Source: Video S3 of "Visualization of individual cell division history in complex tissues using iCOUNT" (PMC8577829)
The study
The authors build a genetic cell division counter, in which a recombinase switches the fluorescent tag on an endogenous stable protein, and test it in mouse and human cells, mouse tissues and human brain organoids.

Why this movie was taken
It tests the human version (miCOUNT) inside intact tissue. Forebrain-regionalized organoids were grown from H9 human embryonic stem cells carrying tagged histone H3.1. At 23 days in culture they were injected with Cre-expressing plasmid and electroporated; only cells that receive Cre can switch tags. Red: H3.1-tdTomato, the tag made before Cre recombination. Green: H3.1-mNeonGreen, the tag on histones made after it. Both label nuclei. Live confocal imaging of the whole organoid in Matrigel, single merged panel, tiles stitched. Imaging began 24 h after Cre injection and lasted 54 h, one image every 10 min; playback slows for part of the film. An arrow marks one green cell. The film opens with a title card. Scale bar 20 µm.

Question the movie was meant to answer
How do the red and green histone signals of individual cells in an intact organoid behave over time after Cre, and what do the labelled nuclei do?

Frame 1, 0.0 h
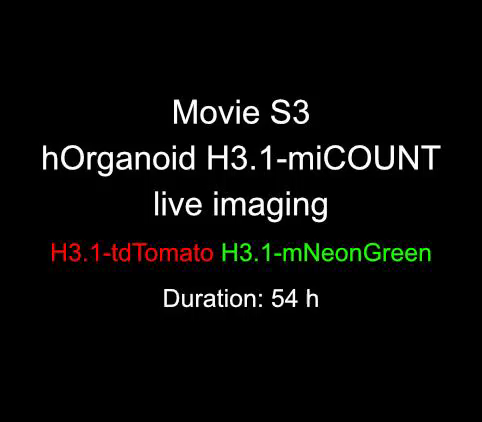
The organoid is human forebrain tissue at about day 24. At this age such organoids typically consist of neuroepithelial buds, in which elongated progenitors line a fluid-filled lumen. In neuroepithelium generally, the nuclei travel between basal and apical surfaces with the cell cycle, copying DNA away from the lumen and dividing beside it.

Every cell carries tagged H3.1, a core histone made mainly in S phase and packed into newly replicated chromatin, where it is long-lived. Before recombination the tagged allele yields H3.1-tdTomato. Where the electroporated plasmid supplies Cre, the allele switches permanently, so new histone carries mNeonGreen while no new tdTomato histone is made. The old histones should then be shared between daughters, roughly halving per division, as mNeonGreen histone refills the chromatin. The tdTomato level relative to the starting level thus records divisions, provided that protein turnover and bleaching stay small. Unrecombined neighbours should keep making tdTomato histone and serve as an internal reference.

The experiment asks whether this exchange can be followed in single, moving nuclei inside intact tissue. This frame is only the title card, so it shows no cells. From the protocol, filming starts 24 h after Cre delivery, so some cells may already have switched and even divided.

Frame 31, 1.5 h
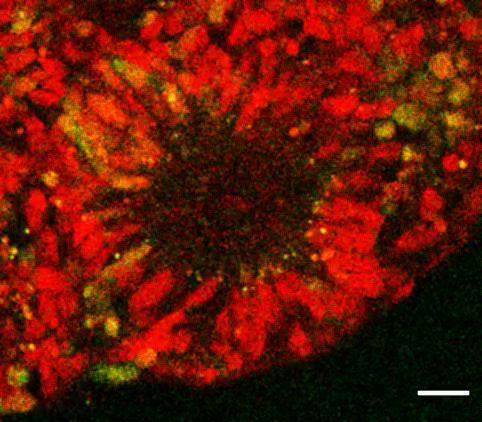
The progenitors form a neuroepithelial bud, with elongated nuclei pointing radially at a nucleus-free centre about 60 µm across. This is probably the lumen, perhaps with a rim of apical processes. The slender shape fits nuclei squeezed into a crowded pseudostratified epithelium, where they sit at different depths.

Most nuclei carry almost only H3.1-tdTomato, so most cells have not switched. A minority also contain H3.1-mNeonGreen, several of them grouped on one flank of the bud. The most mNeonGreen-rich lies at the organoid's outer edge, yet it is still a mixed nucleus: its H3.1-tdTomato is only about a quarter to a third below that of unrecombined neighbours. About a day after Cre, mixed nuclei are expected, because new histone joins the old rather than replacing it at once. The grouping could reflect uneven plasmid delivery or sister cells.

The small specks around the lumen and some rounded bodies shine in both channels. They may be dying-cell fragments or autofluorescence, so dual signal alone does not prove recombination. This first tissue view gives a starting state, not yet a change.

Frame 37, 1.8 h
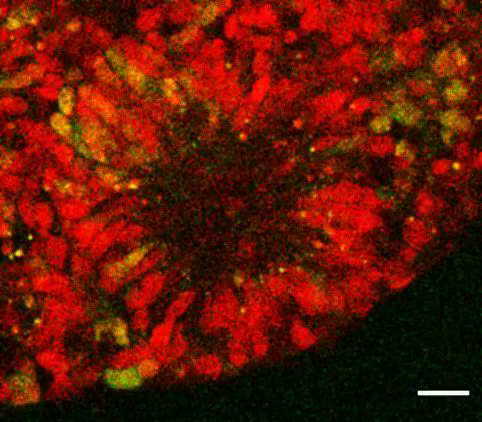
The progenitor nuclei are shifting and changing outline within the epithelium, while the mix of old and new histone stays much the same. That fits the chemistry: nuclei can move or bend in minutes, but replacing H3.1-tdTomato takes S phases and divisions.

On the flank rich in recombined cells, two compact mixed nuclei now stand apart on the basal side, where a blurred streak lay before. They could be sisters, but no condensed chromosomes or separating plates are visible, so nuclei sliding into the focal plane is the safer reading. Near the outer edge, a mixed nucleus or cluster forms a clearer arch around a dark space, perhaps bent by a neighbour or vacuole.

The mostly mNeonGreen cell at the surface shortens into a compact block and looks brighter. Compaction or a focus shift probably concentrates its signal, so this need not mean new histone synthesis. The lumen-side specks change from image to image, as loose debris would, unlike the more persistent nuclei.

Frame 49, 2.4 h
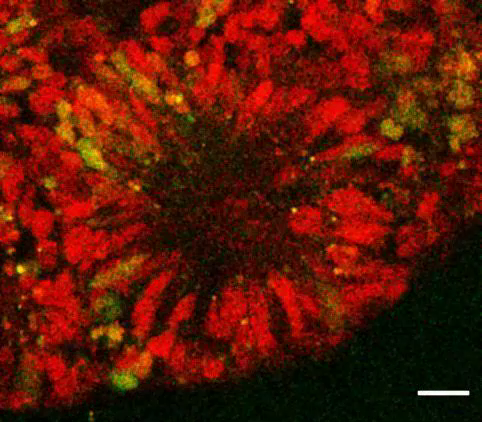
The progenitors keep sliding past one another, and their nuclei separate into slimmer, more distinct radial spindles, especially on the side of the bud nearest the organoid's edge. One unrecombined nucleus now sits rounded at the lumen-facing end of its cluster. That is where a progenitor would go to divide, but I see no condensed chromosomes, so apical nuclear migration is only a possibility.

On the recombined flank, a mixed nucleus just apical of the earlier pair becomes sharper and richer in mNeonGreen over successive images. Within about half an hour, this more likely reflects a nucleus entering the focal plane than a burst of histone synthesis. The pair stays together, but its origin remains unresolved.

The arched mixed structure near the edge turns lumpy but holds together as one arch from image to image. A lobed or bent nucleus therefore fits better than a dying one breaking into pieces. The mNeonGreen-rich surface cell shrinks further while staying bright, consistent with continued compaction or rotation.

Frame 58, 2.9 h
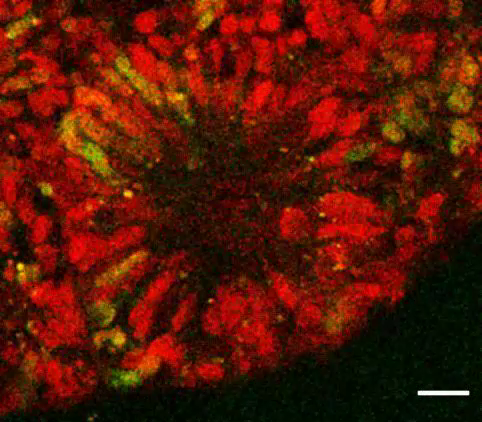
The progenitors are rearranging their nuclei in the crowded epithelium, and one recombined nucleus now shows how neighbours can distort its count. On the side near the organoid's edge, its H3.1-mNeonGreen first overlaps an unrecombined nucleus, then forms a separate oval as the two become resolved. Its apparent loss of H3.1-tdTomato is therefore probably less overlap, not dilution by division.

A second distortion is appearing. Unrecombined nuclei across the bud have lost about 15% of their H3.1-tdTomato signal since the first image, without dividing in view. That is too fast and too uniform for histone dilution, so bleaching is the likeliest cause.

The rounded apical nucleus narrows and a gap of a few micrometres opens behind it. Its smooth outline and lack of condensed chromosomes still leave division unproven.

On the recombined flank, the mNeonGreen-rich nucleus lengthens radially, while the supposed pair blends into a curved band, weakening the sister-cell reading. The surface cell spreads along the edge and dims, arguing against steady compaction.

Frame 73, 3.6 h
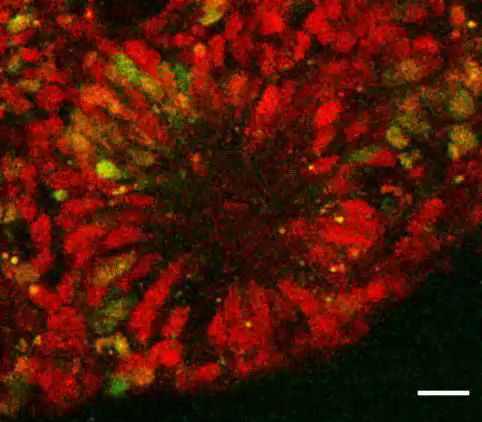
A recombined progenitor on the mNeonGreen-rich flank is packing its chromatin into a smaller volume. Its radially stretched nucleus shortens from 3.0 h, and by 3.5 h it is a compact, bright body that stays bright at 3.6 h. H3.1-tdTomato and H3.1-mNeonGreen seem to brighten together, so existing histone is probably being concentrated rather than new histone made. Early mitotic condensation is possible, but the body lies well basal of the nucleus-free centre, and I see no metaphase plate or separating daughters. Pyknosis or a nucleus turned end-on would look similar.

The rounded apical nucleus stays distinct until 3.2 h, dims by 3.4 h and is then lost without visible daughters. Division would share its histone, not erase it, so it probably left the focal plane.

Nearer the lumen on the recombined flank, an mNeonGreen-rich nucleus emerges and persists, probably by moving into focus. Between its unrecombined neighbours, the mNeonGreen oval stays separate, supporting the overlap explanation.

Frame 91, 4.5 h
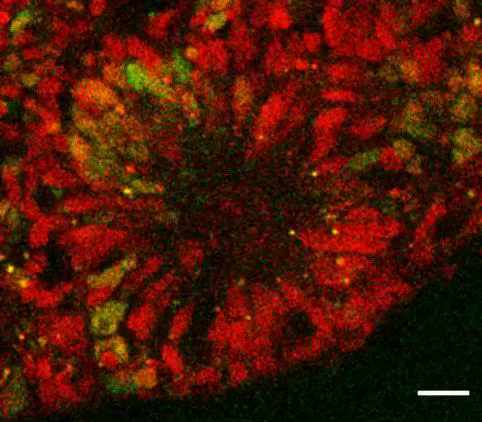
The recombined progenitor that compacted on the mNeonGreen-rich flank now looks more like a dying cell than a dividing one. Its chromatin shrinks to a small, smooth, bright ball at 3.9–4.2 h and is gone by 4.4 h, with no plate or daughters seen and no move to the apical surface. This favours pyknosis followed by clearance or loss from focus, although division outside the plane remains possible. Either way, its disappearance is not dilution of H3.1-tdTomato by division.

Near the organoid's edge, an unrecombined nucleus or body fills the hollow of the mixed arch from about 4.2 h. This supports a nucleus bent around a neighbour over fragmentation, though one cell engulfing another could look alike. The mNeonGreen-rich nucleus just apical of it rounds and sharpens, probably by shape change plus a shift in depth.

On the same side, an unrecombined nucleus appears near the lumen at 4.2 h and persists, consistent with apical migration or entry into focus. Other mixed nuclei keep roughly the same old-to-new histone balance, as expected over one hour.

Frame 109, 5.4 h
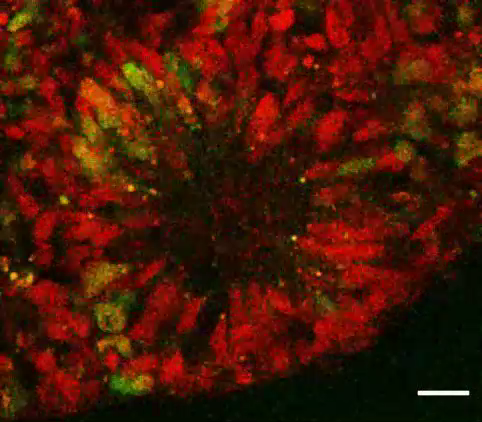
The mixed nucleus just apical of the arch reveals a histone-poor centre a few micrometres wide. It is faint by 4.4 h, clearest at 4.7–5.3 h, and partly filled by 5.4 h. Replication or division would not empty a nucleus this way. A large nucleolus, which contains little H3.1, a vacuole, or a neighbour indenting the nucleus could each explain it; early death is possible, but the nucleus neither shrinks nor breaks up. The neighbouring arch thins into a cap over its unrecombined partner, again favouring a bent nucleus over fragmentation.

An mNeonGreen-rich nucleus emerges beside the ring on its lumen side from about 4.7 h. It probably moved into focus, because the ring nucleus remains and no division is seen. The mNeonGreen-rich surface cell, faint at 4.9 h, brightens abruptly by 5.4 h, too fast for new histone to be the likely cause.

Across the bud, unrecombined nuclei have now lost about 30% of their starting H3.1-tdTomato while mNeonGreen nuclei keep theirs. Mixed nuclei therefore drift toward an mNeonGreen-rich look without needing to divide. I see no mitosis.

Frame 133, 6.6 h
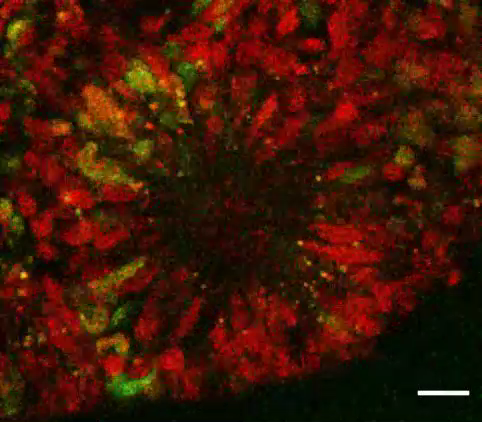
A recombined progenitor beside the ring-shaped nucleus stretches its nucleus toward the lumen. The broad wedge at 5.4 h becomes a slim radial rod whose apical tip advances about 7 µm by 5.9 h and then holds, while its basal end moves less. H3.1-tdTomato and H3.1-mNeonGreen fill the rod together, so old and new chromatin are being reshaped as one. In other neuroepithelia, cytoskeletal motors and crowding push nuclei apically before mitosis. That could be starting here, but squeezing between neighbours or tilting into the focal plane would look alike, and half an hour of movement followed by a stop does not settle it.

The ring nucleus keeps its histone-poor centre at times and stays intact, weakening the early-death reading. It separates from its mNeonGreen-rich neighbour, which slims into its own spindle. Their different tag ratios argue against newly formed sisters, which should inherit similar mixtures.

At the surface, the mNeonGreen-rich nucleus lies against a more mixed one. The two are distinct at 5.8–6.1 h and blend into a crescent by 6.6 h, so the crescent is probably two cells rather than one moulded cell. I see no mitosis.

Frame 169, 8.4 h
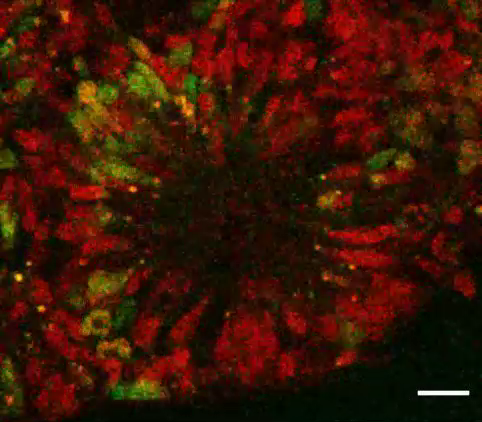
The recombined progenitor that seemed to be heading for the lumen has pulled back. Its slim rod holds its position until about 7.7 h, then within half an hour the apical tip withdraws about 6 µm and the nucleus shortens into a blunt wedge, still in place at 8.4 h. This weakens the pre-mitotic migration reading; reversible squeezing or tilting fits better.

Across the bud, a compact body appears at the lumen border by 7.9 h and persists, an unrecombined part beside bright lumps that carry both tags. It could be a progenitor nearing division, but no plate or daughters are visible and dying-cell debris fits at least as well. Just basal of it, the mNeonGreen-rich oval shifts basally by 6.9 h and stays there, consistent with nuclear movement or a change of depth.

Unrecombined nuclei now show only about 60% of their starting H3.1-tdTomato. Switched nuclei have faded in step and their mNeonGreen has hardly risen, so the greener balance of the recombined flank is not evidence of division. The ring nucleus keeps its hollow centre, clearest at 8.0–8.4 h, further arguing against rapid death.

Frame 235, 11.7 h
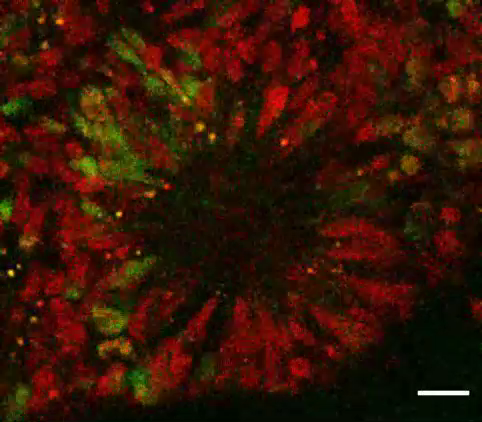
The recombined progenitor beside the ring nucleus reaches for the lumen again, so its earlier withdrawal was reversible. Its apical end advances about 10 µm between 8.4 and 8.9 h and stays near there, while the nucleus narrows into a radial spindle by 11.7 h. This quick extension followed by a hold fits episodic pushing or squeezing through crowded epithelium, although tilt into focus could contribute. In zebrafish retina, too, nuclear movement is mostly stochastic outside brief premitotic runs (PMC2791877).

The ring nucleus stays hollow until about 9.5 h, then looks mostly filled, with a faint hollow again near 11.3–11.6 h. A hole that comes and goes in an intact nucleus favours a nucleolus or indentation crossing the optical section over death. At the surface, the mNeonGreen-rich nucleus and its mixed neighbour stack into a column, as two overlapping cells would.

Across the bud, the mixed lumen-side body is gone by 8.8 h without visible daughters, so the pre-division reading loses support. The mNeonGreen oval basal of it fades after about 10.5 h, perhaps leaving focus. I see no mitosis and no clear stepwise loss of H3.1-tdTomato.

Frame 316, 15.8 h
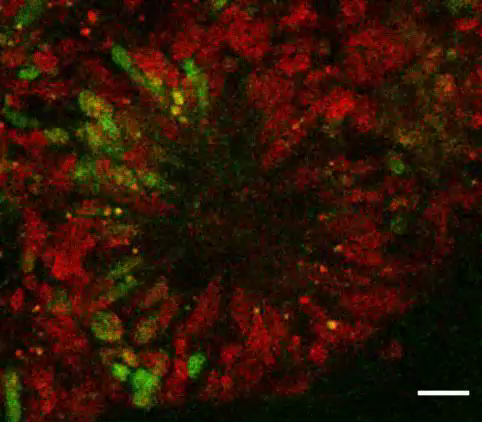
The recombined cells at the organoid's surface now stand out as at least three mNeonGreen-bright nuclei. The one above the old surface pair turns bright from about 14.3 h, a small separate nucleus is distinct by 15 h, and a faint neighbour comes and goes from 12.8 h before it is clear at 15.8 h. This shows several cells rather than one deformable cell. New histone could contribute over two hours, but entry into focus is likely too. Their H3.1-tdTomato is about 60–90% of that in unrecombined neighbours, so past dilution is modest at most, and no division is seen here.

The spindle nucleus that reached toward the lumen by 8.9 h neither rounds up nor arrives there. From 13.1 h it resolves into two slim, parallel profiles, more likely overlapping neighbours than daughters. On the recombined flank, an mNeonGreen-rich nucleus sharp by 13.7 h lengthens radially, as in a crowded epithelium.

The former ring nucleus stays intact. Its tag ratio fluctuates, while unrecombined nuclei across the bud have lost about half their starting signal, so loss of H3.1-tdTomato cannot be read as division here.

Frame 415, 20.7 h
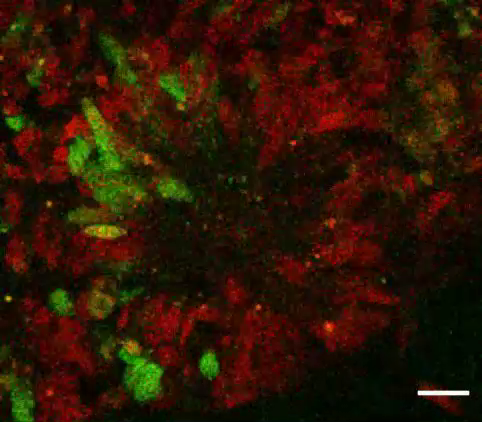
The recombined flank is now richer in mNeonGreen histone, as expected if switched progenitors keep packing new H3.1 into replicating chromatin. This is the first rise that general fading cannot explain: unrecombined nuclei keep nearly the same H3.1-tdTomato over these five hours, while mNeonGreen in switched nuclei climbs and their old-histone level starts to fall below that of neighbours. Nuclei also change depth: one mNeonGreen-rich nucleus basal of the former ring nucleus appears within 50 minutes by 16.6 h and persists, too abrupt for synthesis alone. A spindle-shaped nucleus, traceable from about 16.6 h, still carries much H3.1-tdTomato at 20.7 h beside mNeonGreen-rich nuclei, probably because it switched later or divided less.

On this flank, a long mNeonGreen-rich profile reaches toward the lumen by 19.9 h, and a separate oval nucleus lies at the lumen border by 20.7 h. This could be apical migration, or two overlapping nuclei separating; I see no mitotic figure.

The former ring nucleus shows its hollow centre again at 16.1–16.4 h and by 20.7 h while staying intact. At the surface, the mNeonGreen-rich cluster resolves into three lobes by 19.9 h, supporting several cells, then merges again.

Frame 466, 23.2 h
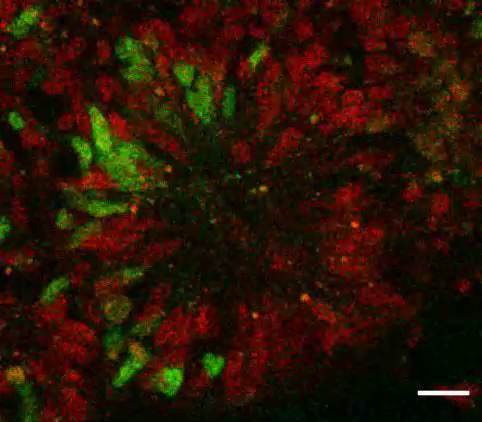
A recombined progenitor rounds up beside the lumen but does not divide in view. The oval nucleus that lay at the lumen border at 20.7 h is compact for most of 21.1–21.8 h, then lengthens again into a radial spindle at 22.0–22.1 h and merges with a long mNeonGreen-rich profile of the flank by 22.3–22.6 h. Apical rounding is what neuroepithelial progenitors typically do for mitosis, but a mitotic nucleus should not lengthen again without dividing, and I see no plate or daughters. Transient rounding, a turn end-on, or two nuclei passing one another fits better.

The spindle nucleus still rich in H3.1-tdTomato shortens and shifts about 10 µm basally by 22.8 h, while the nearby surface cells barely drift. This fits basal nuclear movement; its lower old-histone share as it fades is too quick, without a visible division, to count as dilution.

More slim mNeonGreen-rich nuclei enter view along the recombined flank, probably largely through depth changes. The surface cluster splits into bodies that stay apart from about 22.0 h, confirming several cells.

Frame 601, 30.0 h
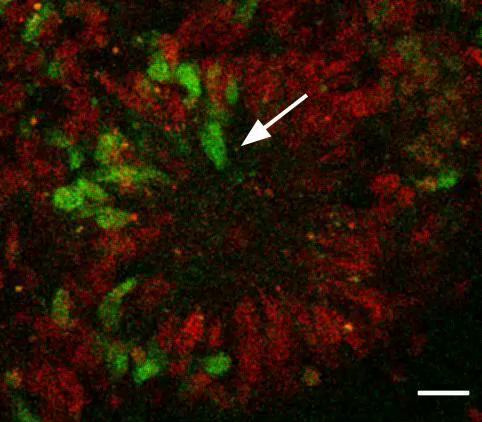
A recombined progenitor, the arrowed cell, is moving its nucleus toward the lumen, the clearest apical migration so far. Its mNeonGreen-rich nucleus is part of one long radial profile at 26.6 h. By about 28 h it has separated from a more basal nucleus, and its leading tip advances about 15 µm between 26.6 and 28.9 h, roughly 6–7 µm per hour. Playback slows from about 29 h, so the further micrometre or two by 30.0 h took only about 20 minutes and is no stall. The basal partner barely moves, so tissue drift cannot explain this. In mouse telencephalon, G2 nuclei cover about 45 µm in 1.5–3 h (PMC11659106), so this nucleus is slower. It is still elongated and shows no mitotic figure. The two are probably overlapping neighbours rather than new sisters, since they part well away from the lumen.

On the recombined flank, the mNeonGreen-rich mass resolves into separate slim nuclei with differing H3.1-tdTomato shares, so overlap had blended several histories. A curved mNeonGreen-rich nucleus occupies the former ring nucleus's place from 26.6 h; whether it is the same nucleus is uncertain.

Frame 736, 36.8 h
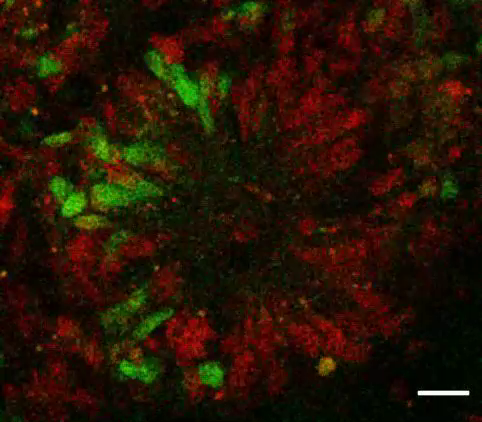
The arrowed progenitor completes its apical journey and divides beside the lumen, the first clear mitosis of the movie and strong support for reading its migration as G2. Playback is slowed here, so these steps are about 10 minutes apart. Its nucleus is still elongated at 31.8 h, is a sphere about 12 µm wide with a hollow centre at the lumen border by 32.2 h, as in prometaphase, and forms a dense bar in a faint halo at 32.7 h, a metaphase plate. By 33.4 h two compact bright bodies lie side by side, roughly along the apical surface, as expected for late anaphase or telophase when both daughters stay in the epithelium. Rounding to separation took only about half an hour.

In the next image, at 34.5 h, two larger nuclei lie about 10–15 µm more basally, most likely the daughters decondensing and returning. They soon join the mNeonGreen-rich cluster, where identity is lost.

Both daughters inherit mNeonGreen histone. Their mother's H3.1-tdTomato was already no brighter than the lumen background, consistent with earlier divisions, so this halving cannot be judged. On the recombined flank, neighbours still differ in old-histone share.

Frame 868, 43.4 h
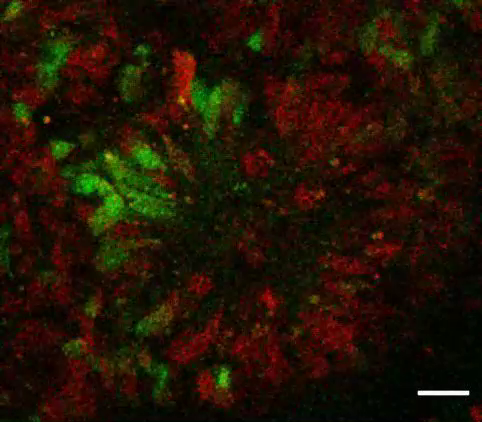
The recombined progenitors keep reshuffling their nuclei at different depths, without another mitosis I can identify among them. On their flank, several mNeonGreen-rich nuclei taper to the lumen border at 37.9 h, then blunt and overlap. One stands out as a smooth sphere about 10 µm across on the basal side around 40.4–41.6 h but is less distinct by 42.2 h. It is far from the lumen and yields no visible daughters, so swelling, a turn end-on or overlap fits better than division. By 43.4 h the group is again a fan of slim nuclei.

Better candidates are unrecombined. One H3.1-tdTomato nucleus at the lumen border becomes a dense bar about 10 by 4 µm at 42.6–42.9 h, as a metaphase plate seen edge-on would, then thickens without separating by 43.4 h. Another stays rounded at the lumen from 41.0 h, more than two hours and long for a normal mitosis, and a third at 43.4 h is ring-like. Prometaphase chromatin could look so, but a nucleolus could too.

Near the mNeonGreen group closer to the organoid's interior, a neighbouring nucleus stays rich in H3.1-tdTomato, so uniform bleaching cannot explain the low old-histone share there.

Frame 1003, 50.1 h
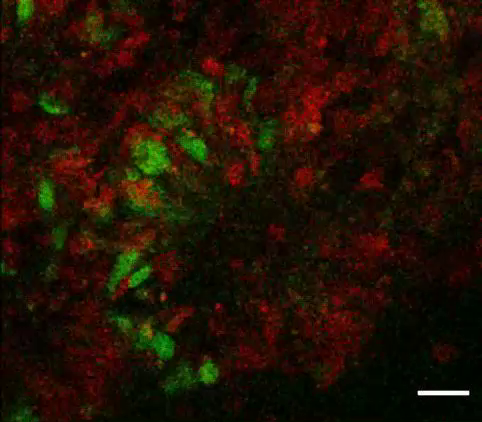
A second recombined progenitor rounds up at the lumen and is very probably in mitosis. In the mNeonGreen group toward the organoid's interior, a slim nucleus points lumenward at 44.5 h. From 45.5 h a dense, mottled body about 10 µm across lies at the lumen border; at 46.1 h it narrows to a bar about 12 by 8 µm, as a turning metaphase plate would. It stays condensed for over an hour, longer than the arrowed cell, and is gone by 46.7 h without visible daughters, so division is not proven.

Unrecombined nuclei also crowd the lumen. The dense one at the border has a second body beside it, about 10 µm away, at 43.5–44.1 h, perhaps its sister. The ring-like one stays rounded there until about 50 h, too long for normal mitosis, so arrest or a dying, displaced cell is likelier.

On the recombined flank, a broad mNeonGreen nucleus at 50.1 h lies next to one still rich in H3.1-tdTomato, so neighbours keep different division or switching histories. At the surface, an old-histone-rich neighbour persists beside an mNeonGreen-rich cell until 49.0 h, then is no longer seen. That is too abrupt for dilution, so a depth change is likelier.

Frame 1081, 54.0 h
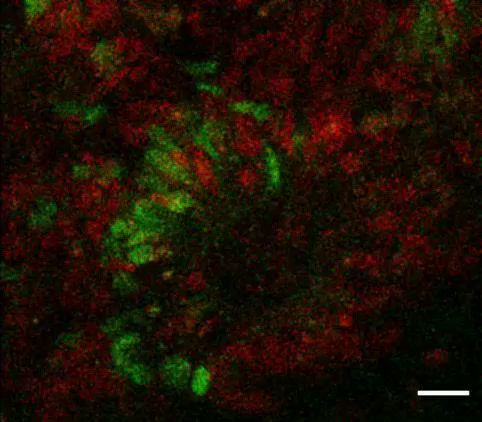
A recombined progenitor near the organoid's interior is probably squeezing its nucleus through a gap between neighbours. Its compact mNeonGreen nucleus at 50.8 h becomes two unequal lobes joined by a thin, radial neck at 51.4 h, then one compact body at 52.1 h. Separating daughters should not rejoin, so deformation or brief overlap fits better than anaphase. A slim nucleus occupies that place at 54.0 h. Farther basally, a threadlike mNeonGreen profile shifts toward the epithelium and shortens into a plumper nucleus with a trailing tip by 52.1–52.7 h, also consistent with squeezing, though its later identity is unclear.

The broad nucleus at 50.1 h gives way to slim profiles by 50.8 h, supporting overlap or an end-on view. At the end, mNeonGreen-rich nuclei still interleave with H3.1-tdTomato-rich ones along the recombined flank. The tissue thus retains mixed switching and division histories, but shifting focus and overlap prevent exact division counts by eye. I see no further clear mitosis.

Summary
The neuroepithelial progenitors line a lumen in a bud, their slender nuclei packed at different depths. Where Cre acts, the H3.1 allele switches tags. Old H3.1-tdTomato should then be shared between daughters while H3.1-mNeonGreen joins chromatin replicated in S phase. At 1.5–8.4 h most nuclei were unswitched, and those on the recombined flank were mixed. Over the same hours unswitched nuclei lost about 40% of their tdTomato signal, so much of the early greening is fading. From about 20 h mNeonGreen itself rose, and at 54.0 h mNeonGreen-rich nuclei still lay among tdTomato-rich neighbours.

The arrowed progenitor linked nuclear movement to the cell cycle. Its nucleus advanced about 15 µm toward the lumen between 26.6 and 28.9 h, rounded there by 32.2 h, formed a plate at 32.7 h and two compact bodies by 33.4 h. Playback is slowed here: rounding to separation took about 30 minutes. Two nuclei, probably the daughters, lay more basally one image later. Another recombined progenitor was condensed at the lumen at 45.5–46.5 h without visible daughters. Elsewhere nuclei slid, stretched and retracted in the crowded tissue, often without dividing.

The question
The movie answers partly. Recombined cells shift from mixed toward mNeonGreen-rich chromatin, but until about 18 h their tdTomato fell only in step with unswitched nuclei. From about 20 h it fell to roughly 80% of theirs on average, lower in some nuclei, while mNeonGreen rose. That later part fits replacement of old histone over S phases and divisions. Nuclear behaviour is clearer: the arrowed cell migrates apically, divides at the lumen and passes mNeonGreen histone to both daughters (26.6–34.5 h).

Stepwise halving of H3.1-tdTomato in one lineage is not shown. The arrowed mother's tdTomato was already no brighter than the lumen background, and its daughters soon merged into a cluster. Unswitched nuclei dimmed by about 70% by 54.0 h, so counting divisions needs tracked ratios normalised to these neighbours.

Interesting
1. Apical nuclear movement may be reversible and uncoupled from mitosis. A recombined nucleus extended about 7 µm lumenward by 5.9 h, withdrew about 6 µm around 8.0 h and extended about 10 µm by 8.9 h without rounding. Crowding could cause this; zebrafish retinal nuclei also move stochastically outside brief premitotic runs (PMC2791877). Confidence is moderate to low, because tilt looks similar. Three-dimensional tracking with a membrane marker and a cell-cycle reporter, with myosin inhibited, would test it.

2. Unswitched nuclei lost tdTomato fast at first, then slowly: about 40% by 8.4 h, 60% by 30 h, 70% by 54 h. Bleaching slowed by new synthesis would give this shape. The loss is clear; the cause is a guess, since depth or tissue change could contribute. Imaging matched organoids at lower frame rates, and an unexposed region at the end, would tell.

3. Some rounded unswitched nuclei stayed at the lumen for hours, one from about 43 to 50 h, whereas the arrowed cell separated its chromosomes in half an hour. They may be arrested in mitosis, perhaps by light, or dying. The persistence is fairly clear; the identity is not. Phospho-H3 and cleaved caspase staining after imaging, with an unimaged control, would separate these.

